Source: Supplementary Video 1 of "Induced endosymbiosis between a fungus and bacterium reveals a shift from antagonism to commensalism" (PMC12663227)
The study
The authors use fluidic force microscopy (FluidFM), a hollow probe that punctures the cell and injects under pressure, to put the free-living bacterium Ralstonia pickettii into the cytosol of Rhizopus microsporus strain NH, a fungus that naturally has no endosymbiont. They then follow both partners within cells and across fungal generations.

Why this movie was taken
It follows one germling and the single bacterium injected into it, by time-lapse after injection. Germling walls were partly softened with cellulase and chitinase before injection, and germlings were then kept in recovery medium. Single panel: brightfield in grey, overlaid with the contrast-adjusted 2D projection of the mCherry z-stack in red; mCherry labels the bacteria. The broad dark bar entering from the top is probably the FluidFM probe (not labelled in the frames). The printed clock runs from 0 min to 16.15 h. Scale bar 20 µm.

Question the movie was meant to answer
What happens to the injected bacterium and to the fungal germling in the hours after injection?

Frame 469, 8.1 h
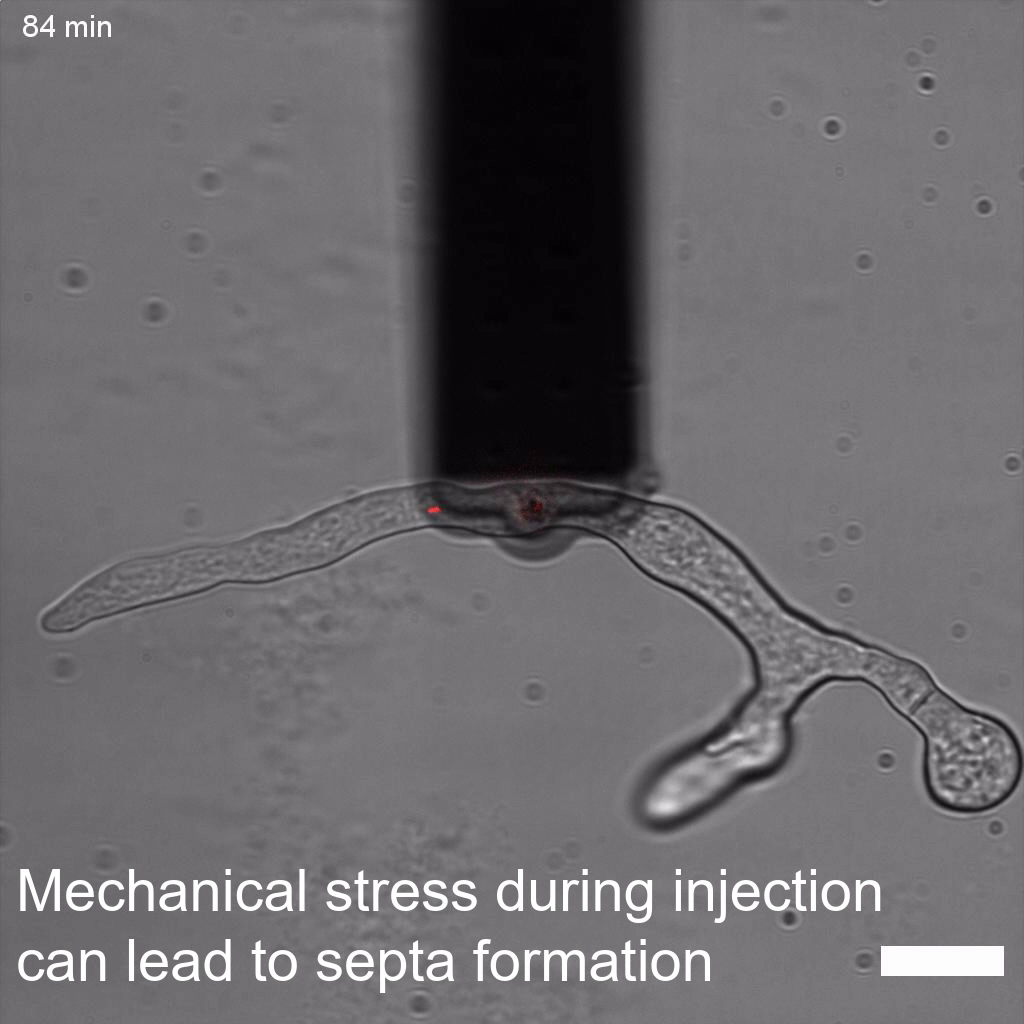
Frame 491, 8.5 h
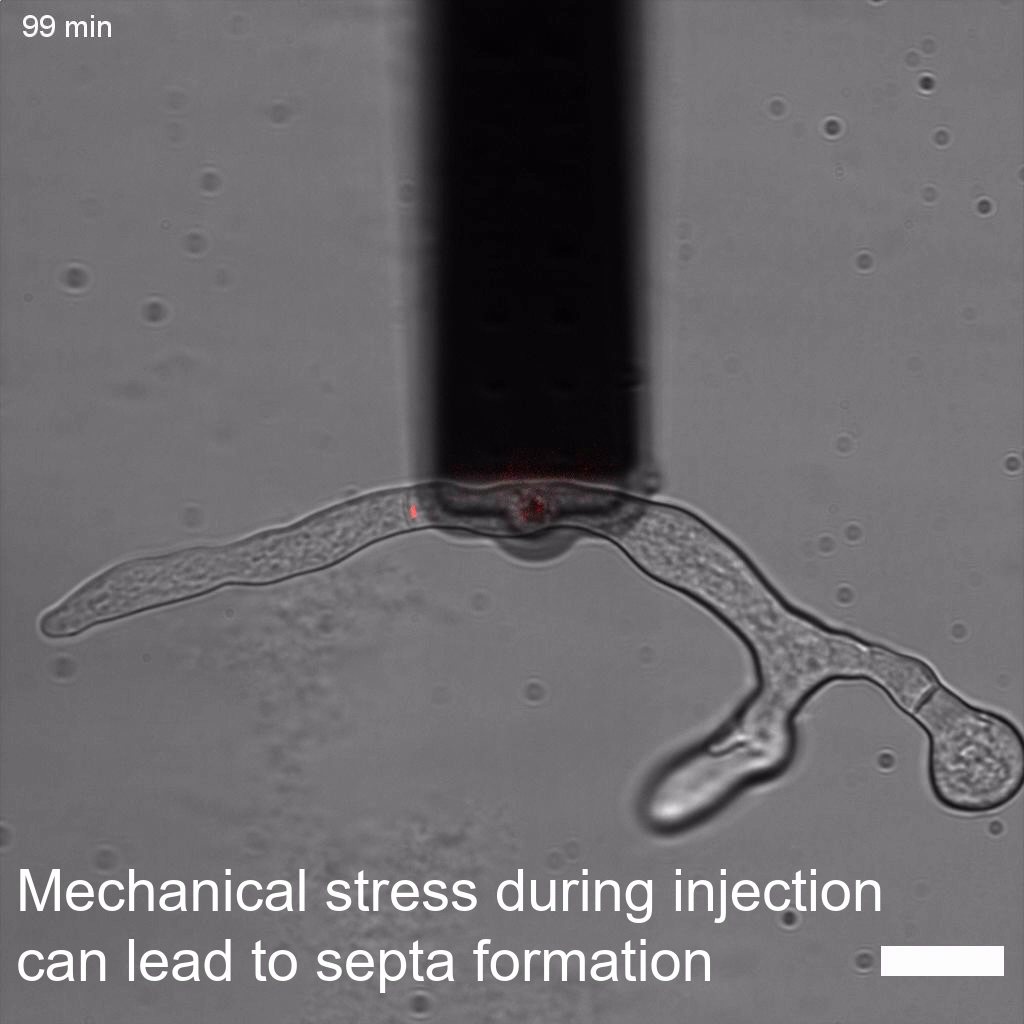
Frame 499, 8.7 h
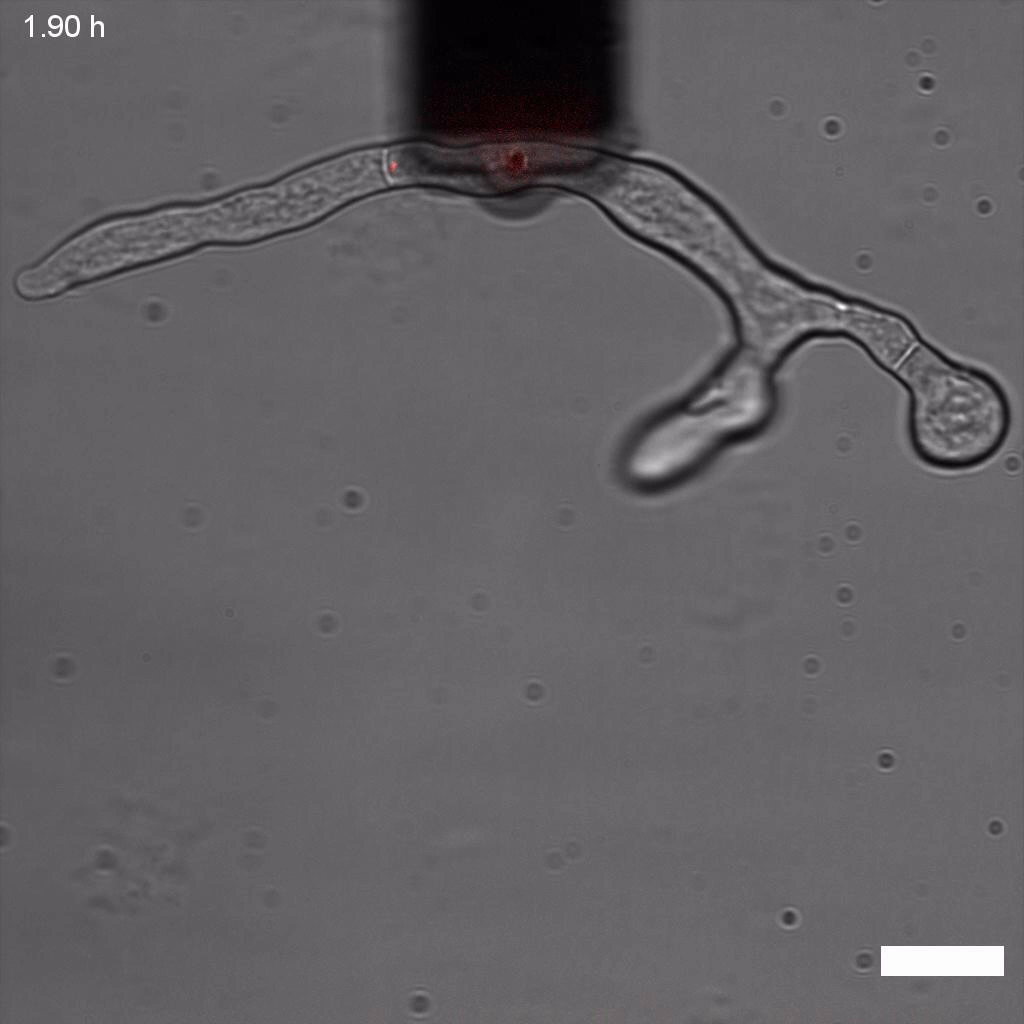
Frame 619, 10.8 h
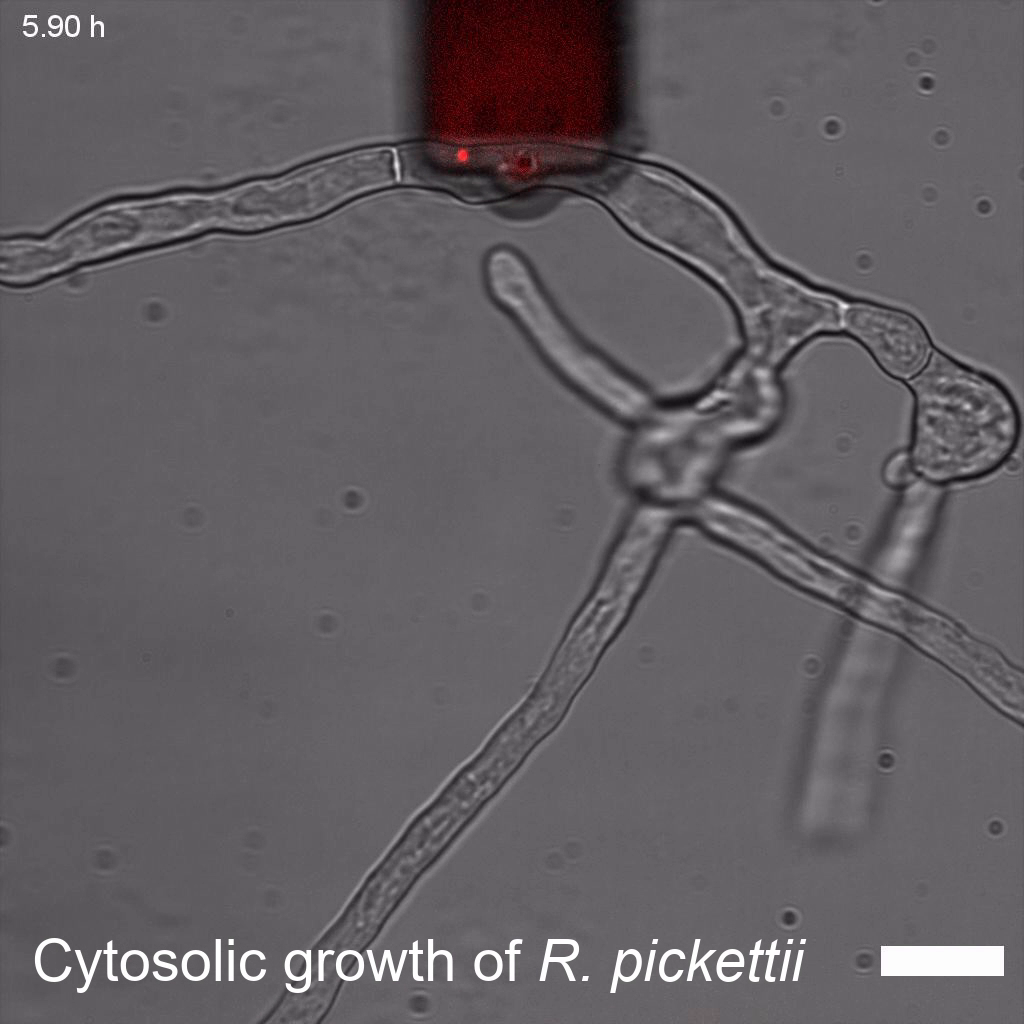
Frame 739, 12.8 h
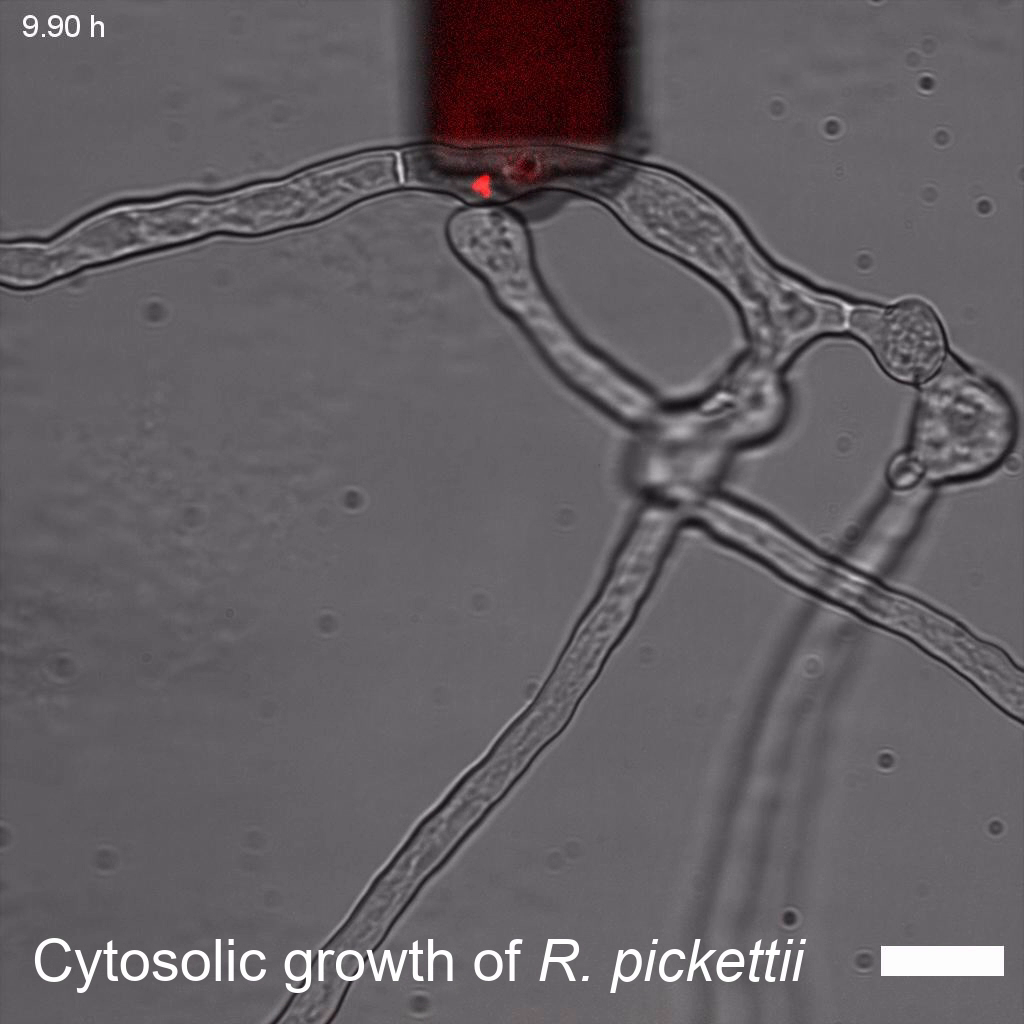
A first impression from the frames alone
The hypha that later balloons stalls and rounds up before it visibly reaches the punctured hypha. Seen: three hyphae arise from the same branch end. Two run far across the field. The upper one gains only about 6 µm from 3.65 to 4.65 h, then nearly stalls around 5.4-6.4 h with a rounded, slightly widened tip, still several µm short of the punctured hypha in projection. It then moves again and swells as it meets it. Inference: physical blockage alone, as my notes proposed, does not explain the first slowing. The tip may respond at a distance to its own hypha, the wound, the bacterium or the probe, or may already be changing fate. It may also be touching the tilted probe at a depth the projection hides, so contact could be earlier than it looks.

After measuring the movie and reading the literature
Fungal tip stalls just short of its neighbour
In one injected fungal germling, one of three new side hyphae slowed, almost stopped and rounded up 3-4 micrometres short of the punctured hypha and probe, then resumed, met it and slowly ballooned; the cause is untested, and one of its two sister tips was also slowing with nothing in its way.

What cannot be tested comes first: there is no mock injection, no second germling of this kind in the three other movies (0 of 3), no raw z-stack, and the sister hyphae leave the view before the key moment. The cause therefore stays open.

What is seen is real. Three hyphae sprout from one old branch. One, 1 of 3, curves back toward the punctured segment held by the probe and later balloons. Its tip falls from 41 to 19 to 8 µm/h within 0.75 h, runs at 5-6 µm/h until 4.9 h, then at 0-2 µm/h until 6.4 h. The gap to the hypha or visible probe is 15 µm when slowing begins, 4.0 µm at 5.15 h and 2.8 µm at 6.4 h. The apex widens from 5.9 to 7.4 µm between 4.15 and 4.90 h while its shaft stays near 6.4 µm. It then grows again at 5-10 µm/h, meets or overlaps the hypha by 7.15 h, and reaches 10 µm width at 7.4 h. The germling creeps slightly, up to about 0.5 µm during the stall, too little to change the picture. A hypha from the spore grew about 40-70 µm/h meanwhile, so neither the display nor the medium had stopped.

The first reader's negative inference holds: touching a visible object does not explain the early slowing. The worry about contact hidden in depth does not, since a projected gap is the smallest possible gap. Growth mainly in depth is unlikely from the defocus rim, but a small share is possible.

The field holds one partial control. Of two sisters growing into open space, one slows from 60 to 37 µm/h and one speeds up from 73 to 105. Slowing alone is thus not specific to facing the wound; stalling might be. Unequal supply among the tips is my preferred reading at only 40%. Against it, the slowing sister was never seen to stall, and the tip revived with no visible change elsewhere. A response at a distance stands at 30%, an early change to a swollen cell at 18%; against the latter, the tip narrows and extends again before contact.

The paper's relevant text, Fig. 1 and supplements do not report this. Nearest opened work is the swelling and stopping of confined Rhizopus hyphae (PMC8092280) and hyphal avoidance (PMC2728830). What is left as new is one timed example: modest, unreplicated and of unknown cause.

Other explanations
(1) Response at a distance to its own hypha (negative autotropism, local oxygen or waste), the wound, the bacterium or the probe: about 30%. For: speed falls with the gap; only the tip facing the segment stalls (1 of 1 facing, 0 of 2 facing away in the time seen). Against: it does not turn away and resumes into the same object; distance and time are confounded in one event; the right sister slows without facing anything. Which of the four cues it would be is wholly untested. (2) Early change to a swollen cell (gemma, sporangium-like or depolarised tip): about 18%. For: widening at 4.40-4.90 h precedes contact; a septate segment near the spore also rounds up away from the probe. Against: it grows as a tip again at 6.65-6.90 h and briefly narrows (7.2 to 6.7 µm); main ballooning comes only after contact. (3) Growth mainly in depth: about 8%. Rim width near the tip goes only from about 1.6 to 1.45 µm through slowing and stall, against 2.2 to 0.6 µm over several z-scan slices of the branch; a drift of 1-2 slices is not excluded and slice spacing is not stated. (4) Hidden transparent obstacle: about 4%, nothing visible. (5) Frozen display or medium-wide arrest: excluded, the spore hypha grew at about 40-70 µm/h during the stall, though it is in a separate septate compartment and so is no test of supply.

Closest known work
Nearest opened: PMC8092280 (passages read): Rhizopus oryzae and Neurospora hyphae slow, stop or depolarise and swell in or after narrow channels. Same: a Rhizopus tip that slows and swells. Differs: caused by confinement, whereas here rounding starts 4-7 µm short of any visible object. PMC2728830 (passages read): review of negative autotropism, cue unproven. Same: possible effect of a neighbouring hypha; differs: turning away, not stall and swelling. PMC11560845 (passages read): same group's FluidFM injections into R. microsporus, with recovery, septa and bursting compartments; no such stall in those passages. PMC7138781 and PMC12069525 (abstracts only): supply from behind the tip. LEFT AS NEW: only one timed example of stall and rounding before visible contact in an injected germling.

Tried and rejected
First automatic tracker jumped to the punctured hypha and was replaced, which in turn failed on in-focus sisters and saturates after merging at 7.15 h; sister tips were read by hand. First scale-bar detection wrong, corrected. Inscribed-circle widths discarded because of holes in the mask; one width reading at 4.90 h, 10 µm behind the tip, is spurious from an internal granule. Probe tilt hiding an earlier contact: rejected by projection geometry. Sister check for edge truncation: right apex fully in view at 4.15 h. Left-arm tip as a further control: leaves the field by 2.4 h, unusable. No septum or other visible event found at resumption.

